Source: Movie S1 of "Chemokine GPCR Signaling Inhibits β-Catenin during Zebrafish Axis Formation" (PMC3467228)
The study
The authors alter the chemokine receptor Ccr7 and its ligand Ccl19.1 in early zebrafish embryos, and examine body axis formation, β-catenin and intracellular calcium.

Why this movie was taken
It is the control example for comparison with embryos in which Ccr7 is altered. Wild-type (AB*) zygotes were injected at the one-cell stage with Calcium Green-1 dextran (calcium-sensitive) and tetramethylrhodamine dextran (calcium-insensitive reference). The single panel appears to be a green and red overlay of these dyes; no label confirms this. Dechorionated embryos were imaged by confocal microscopy, focusing on the superficial layer, starting between the 256- and 512-cell stages (2.5 to 2.75 hours post-fertilization). The methods give one image per 8–10 s; the caption gives 5 min of real time. These do not agree exactly for 53 frames, so the interval is uncertain. No clock or scale bar is visible in the two frames checked. Identification rests on the caption and file order.

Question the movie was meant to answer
What does the calcium signal do, in space and time, in the superficial cells of a control blastula?

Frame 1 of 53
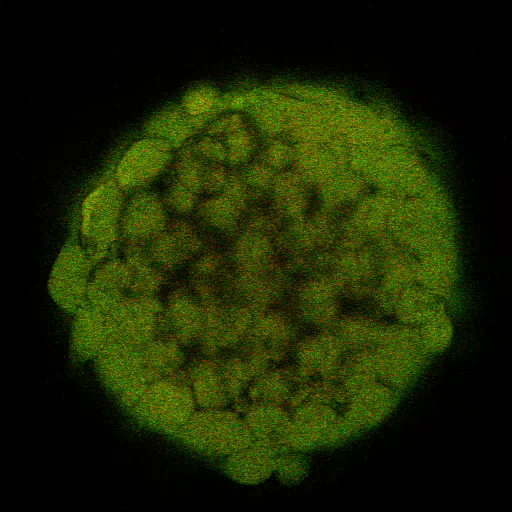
The zebrafish blastula is a mound of cleaving blastomeres on a yolk cell, with an outer layer that will become the enveloping layer over the deep cells. Every blastomere inherits the two dyes injected into the zygote. Calcium Green-1 brightens when cytosolic calcium rises, while the rhodamine dextran reports how much dye and cell volume is in the optical section, so a true calcium rise should lift the first without the second. In other zebrafish work, superficial blastula cells show brief, scattered calcium transients, attributed largely to IP3-triggered release from the endoplasmic reticulum. Ccr7 is a G-protein-coupled receptor that could plausibly feed this pathway, and calcium signalling has been reported to restrain the β-catenin activity that specifies the dorsal side. This control embryo shows what unaltered cells do.

At this moment most cells appear near resting calcium: both dyes fill the rounded blastomeres, and no cell stands out with a clear excess of Calcium Green-1. One bulging peripheral cell has a brighter edge, but rhodamine is raised there too, so dye amount or cell thickness probably explains it. The dim centre and dark intercellular gaps probably reflect the depth of the section, not low calcium. A single frame cannot reveal transients or dorsal identity.

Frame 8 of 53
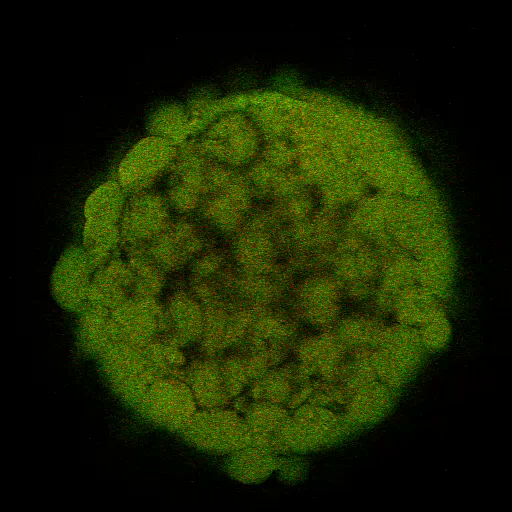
One marginal blastomere probably fires a brief calcium transient just as it slips out of the optical section. Calcium Green-1 in this blurred, bulging cell jumps by about a third in a single scan at frame 7 (roughly 6–10 s) and is already dimming by frame 8, while its rhodamine barely changes and neighbouring blurred cells keep fading. That pattern fits sudden release from internal stores, probably endoplasmic reticulum, but the cell is too far from focus to show its borders or true amplitude.

Division also continues. The peripheral blastomere that had the brighter edge now pinches at its outer margin, and the notch deepens until the cell looks two-lobed, most likely an actomyosin cleavage furrow, although two overlapping cells moving into the section could look similar. This takes about 40 to 70 seconds, a plausible fraction of cytokinesis in the roughly 15-minute cycles known for this stage. The bright edge fades as the cell changes shape, which fits the earlier dye-or-thickness reading. Other zebrafish work links calcium waves to furrow positioning and deepening in early cleavages (PMC12173237), but no distinct Calcium Green-1 rise marks this furrow.

Elsewhere, bulges at the rim fade in both dyes as the outline of the mound draws in, so the section is probably shifting relative to the embryo.

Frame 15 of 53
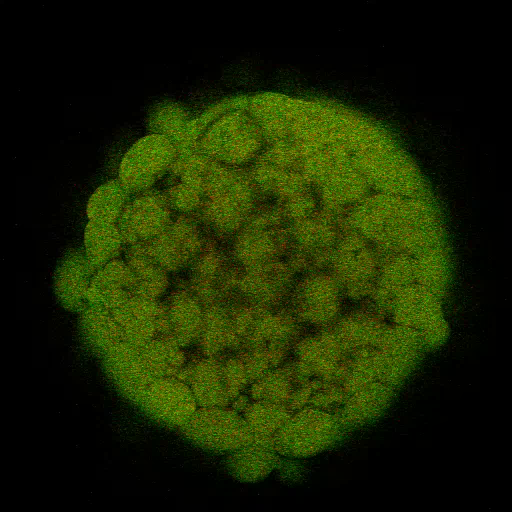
The notched marginal blastomere now appears to be completing cleavage. Its indentation deepens into a continuous boundary, and the two lobes round into separate-looking daughters over roughly 40 to 70 seconds. This steady progression strengthens the furrow interpretation over a chance overlap of two cells, probably reflecting actomyosin constriction followed by the addition of new membrane between the daughters. One optical section cannot show whether a cytoplasmic bridge still joins them.

The larger neighbouring blastomere changes from elongated to rounder, and a cell on the far side of the mound also becomes more sharply outlined. Rising cortical tension during the cell cycle could cause this, although movement through the section could contribute.

The blurred marginal cell that brightened at frame 7 loses its Calcium Green-1 excess by about frames 10–12, as expected for a short transient, although it is also sinking out of the section. Neither daughter shows a sustained excess of Calcium Green-1 over rhodamine. Their division therefore proceeds without a detectable whole-cell calcium rise; a small rise confined to the furrow could still be lost in the noise or between scans.

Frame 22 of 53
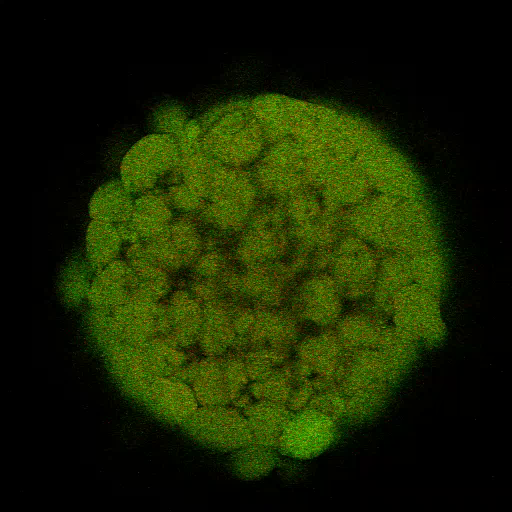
One superficial blastomere at the margin now fires a strong, in-focus whole-cell calcium transient. Its Calcium Green-1 signal climbs by about a quarter at frame 19 and about a half at frame 20, then starts to dim by frame 22. Rhodamine rises much less, by under a fifth, so extra dye or thickness can explain only part of the change and cytosolic calcium must have risen. The main rise takes two scans, roughly 12–20 s, which fits rapid release from internal stores, probably endoplasmic reticulum through IP3 receptors, followed by slower pumping out of the cytosol. The movie cannot identify the source or show whether Ccr7 triggers it.

The signal fills the cell but stops at its border. Adjacent blastomeres stay near baseline, so no wave spreads between cells here; a small profile beside it brightens, but in both dyes, as expected for a cell entering the section. The firing cell becomes more oval and better outlined mainly over frames 13–18, before calcium rises, and its outline then changes little. Calcium is therefore unlikely to have triggered that rounding, which could reflect the cell cycle or a shift of the section. The recently separated daughters on the other side remain quiet, so this transient is not part of their division.

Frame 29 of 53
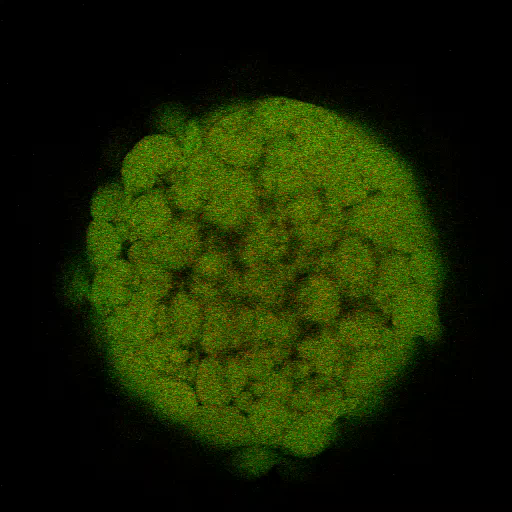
The signalling blastomere now clears its calcium and returns close to rest, completing a single transient. Its Calcium Green-1 excess is about half gone by frame 25, and the cell nearly matches its neighbours by frames 27–28. Rhodamine also falls, by about a fifth from its peak, so slight movement out of the section adds to the dimming, but Calcium Green-1 falls further and cytosolic calcium must have dropped. Recovery from the peak takes roughly 40–80 s, several times longer than the rise. That asymmetry fits a brief opening of release channels followed by slower removal, probably by SERCA pumps refilling the endoplasmic reticulum and by export across the plasma membrane; buffering by the dye may also prolong the decay.

No adjacent blastomere fires during the decline, and the cell does not fire again, which strengthens the view of a cell-autonomous pulse. The cell does not cleave visibly as calcium falls. Among the nearby inner cells, a boundary sharpens between two narrow blastomeres, possibly a new division, without an obvious calcium rise.

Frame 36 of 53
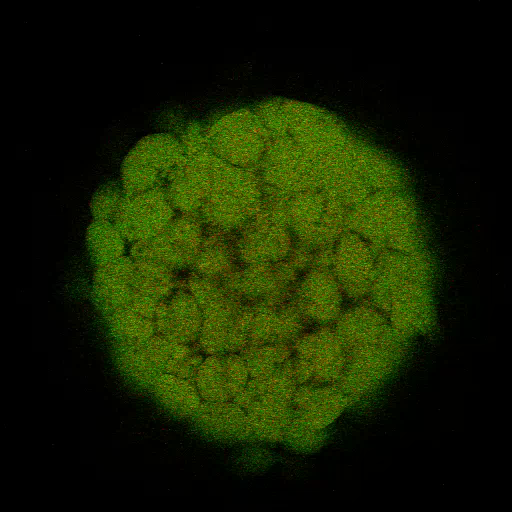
One daughter of the earlier apparent cleavage now fires its own calcium transient. Its Calcium Green-1 rises by about 15–20 per cent over frames 31–32, holds through frame 34 and is nearly back by frame 36, while its rhodamine holds level and then slips slightly, so dye amount or thickness cannot explain the rise. The pulse fills this marginal blastomere and stops at its borders; its apparent sister and the cells behind it stay near baseline. It is weaker and shorter than the pulse on the other side of the mound, perhaps because fewer IP3 receptors opened or because the scan missed the peak. It comes well after the two lobes separated, roughly 100–180 s, so calcium is not rising with the furrow here. It also begins after the first pulse has almost recovered, in a distant cell, which fits sporadic, cell-autonomous release rather than a relayed wave.

The cell that fired first now fades in both dyes, and the smooth edge of another cell appears beside it, mainly because the section is shifting: the outline of the mound keeps shrinking and dark gaps in its centre fill. Some inner outlines sharpen and blur for the same reason. The two narrow inner blastomeres now sit flush within one rounded profile, compatible with sister cells but not proof of division.

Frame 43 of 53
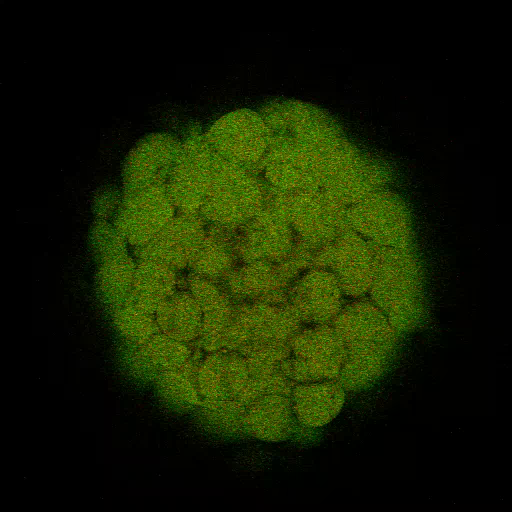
The superficial blastomeres stay calcium-quiet while the optical section passes through different parts of them, so their apparent rounding cannot be read simply as a change in cell shape. Two neighbours at the margin show this best: one gains a smooth, nearly circular profile behind a widening cleft, and the cell beside it gains a curved outline by frames 42–43. A cell on the opposite margin also bulges more roundly. Cortical actomyosin tension and loosened contacts around mitosis could contribute, but over the same scans the sectioned area of the mound shrinks by about 8 per cent while its dark central gaps fill, and cells outside these two fade in both dyes. That pattern is expected if the section is moving toward the animal pole and cutting rounded cells nearer their tops or exposing cells that lay behind others.

No cell shows a whole-cell Calcium Green-1 jump like the earlier pulses. A small marginal cell looks slightly enriched around frames 41–42, but too weakly to count as firing. The boundary between the two narrow inner blastomeres fades within their shared round outline, weakening the earlier suggestion that they were separating sisters; a shallow furrow or the shift in focus would also fit.

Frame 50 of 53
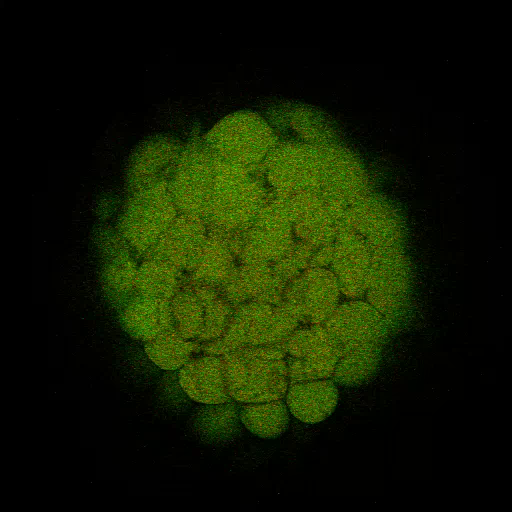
One superficial blastomere at the margin shows a weak calcium rise, a possible further transient. Its Calcium Green-1 rises by roughly 10–20 per cent over frames 48–49 while rhodamine changes less, and the excess fills much of the cell without entering its neighbours. It is smaller than either earlier in-focus pulse, so it remains tentative. Faded peripheral cells should not be read as high in calcium, because rhodamine becomes too faint for comparison as they leave the section.

Along the nearby margin, a fairly continuous surface becomes a row of distinct, near-spherical cells, and the most exposed one is almost circular by frame 47. Zebrafish divisions are still nearly synchronous across the embryo up to about the ninth cycle (PMC13680386), so shared rounding around mitosis is plausible. However, the sectioned area falls by another 12 per cent and the cells outside this row fade in both dyes, so much of the change probably comes from the section cutting through separate cell tops. The rounded cells show no comparable calcium rise.

Beside the brightened cell, an inner rounded profile now contains a dark dividing line, compatible with a cleavage furrow or two closely apposed cells.

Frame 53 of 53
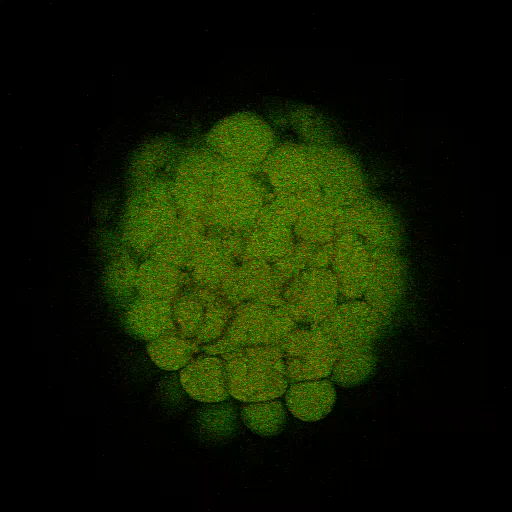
The superficial blastomeres end the movie near resting calcium. The marginal cell that brightened weakly loses part of its Calcium Green-1 signal by frames 52–53, compatible with a small, brief transient. Its rhodamine drops as well, however, so the ratio between the dyes does not clearly recover and movement out of the section could produce the decline; this event stays unconfirmed.

A bulging cell on the opposite margin looks more spherical, and clefts open further between cells of the rounded row. Cortical tension and weak adhesion may contribute, but the outline of the mound is still shrinking, so deeper or higher parts of the same cells are probably being cut. The dividing line inside the inner rounded profile persists through all these scans, strengthening the case for a real boundary or furrow, though not proving division. Other inner outlines come and go with focus.

Across the movie, this control embryo shows two clear transients in separate marginal cells, a probable one in a cell leaving focus near the start and a possible weak one near the end, with no intercellular wave. Calcium release here is sparse and brief; the movie alone cannot show Ccr7's contribution or an effect on β-catenin.

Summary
In this control blastula, superficial blastomeres hold calcium near rest while a few marginal cells fire single brief pulses. Times use about 6 s per frame, the value on which the caption durations of all three of the paper's movies agree; the methods' 8–10 s would lengthen them by up to 1.7 times. A blurred marginal cell leaving focus probably fired at frame 7 (about 35 s). One marginal blastomere notched by frame 8 (about 40 s) and formed two separate-looking daughters by frame 15 (about 85 s), probably through actomyosin cytokinesis. Another marginal cell raised Calcium Green-1 by about half, against under a fifth for rhodamine, peaking at frame 20 (about 115 s) and returning close to rest by frames 27–28 (about 160 s). One of the two daughters then fired a smaller pulse, highest in frames 32–34 (about 185–200 s) and nearly over by frame 36. Fast release from the endoplasmic reticulum through IP3 receptors, then slower pumping, probably explains these shapes, but the movie does not identify the source. No neighbour followed either pulse.

From the first frame to the last, the sectioned mound shrank steadily, losing almost 40 per cent of its area, while its central gaps filled, so the section moved toward the animal pole relative to the embryo. The rounding and separation of cells along one margin in frames 37–53 therefore probably owes much to that shift, with cortical tension around mitosis a possible contributor.

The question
The movie answers partly. Calcium in these superficial cells is mostly steady, with two clear transients in different marginal blastomeres, at frames 19–28 and 31–36. Each fills one cell, rises within about two scans, recovers more slowly and does not spread or repeat. A probable third occurs at frame 7 in an out-of-focus cell, and a weak rise at frames 48–51 is possible but unconfirmed. The enrichment in frames 41–42 does not qualify.

A few pulses in one embryo cannot establish a normal frequency or a dorsal or ventral bias. Noise, the scan interval and the shifting section could hide small, short or deeper events, and fading rim cells lose rhodamine faster than Calcium Green-1, which can mimic high calcium. In the companion Ccr7-overexpression movie, marginal transients recur through most of the recording, but one embryo of each kind does not prove Ccr7's role. That requires counts from many embryos, ideally using a Calcium Green-1 to rhodamine ratio for each cell.

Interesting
1. A marginal blastomere apparently cleaves without a detectable calcium rise (frames 8–15), yet one daughter fires roughly 100 s later (frames 31–36). Furrow calcium may be very local at this stage or unnecessary, and the later pulse may serve something other than cytokinesis. Confidence is moderate for cleavage and for the later pulse, low for absent furrow calcium. Fast volumetric imaging with a membrane-targeted calcium sensor and a membrane marker could test this; local calcium buffering would test need.

2. The strongest firing cell becomes rounder mainly before its calcium rises (about frames 13–18), then changes little. Calcium is therefore unlikely to have triggered the rounding; both might follow the cell cycle, or stretch and tension might promote release. Confidence is low, with one event and a shifting section. Caged-calcium release in single cells, with a myosin reporter and with or without myosin inhibition, would separate these.

3. Neighbouring blastomeres along one margin look rounder nearly together (frames 43–53), without calcium pulses of their own. They may share a mitotic phase, as expected while divisions are still nearly synchronous (PMC13680386), or the section may simply cut nearer their tops. Confidence is low for a true shape change. Histone and membrane reporters in three-dimensional stacks would show whether rounding is real and tracks mitosis.

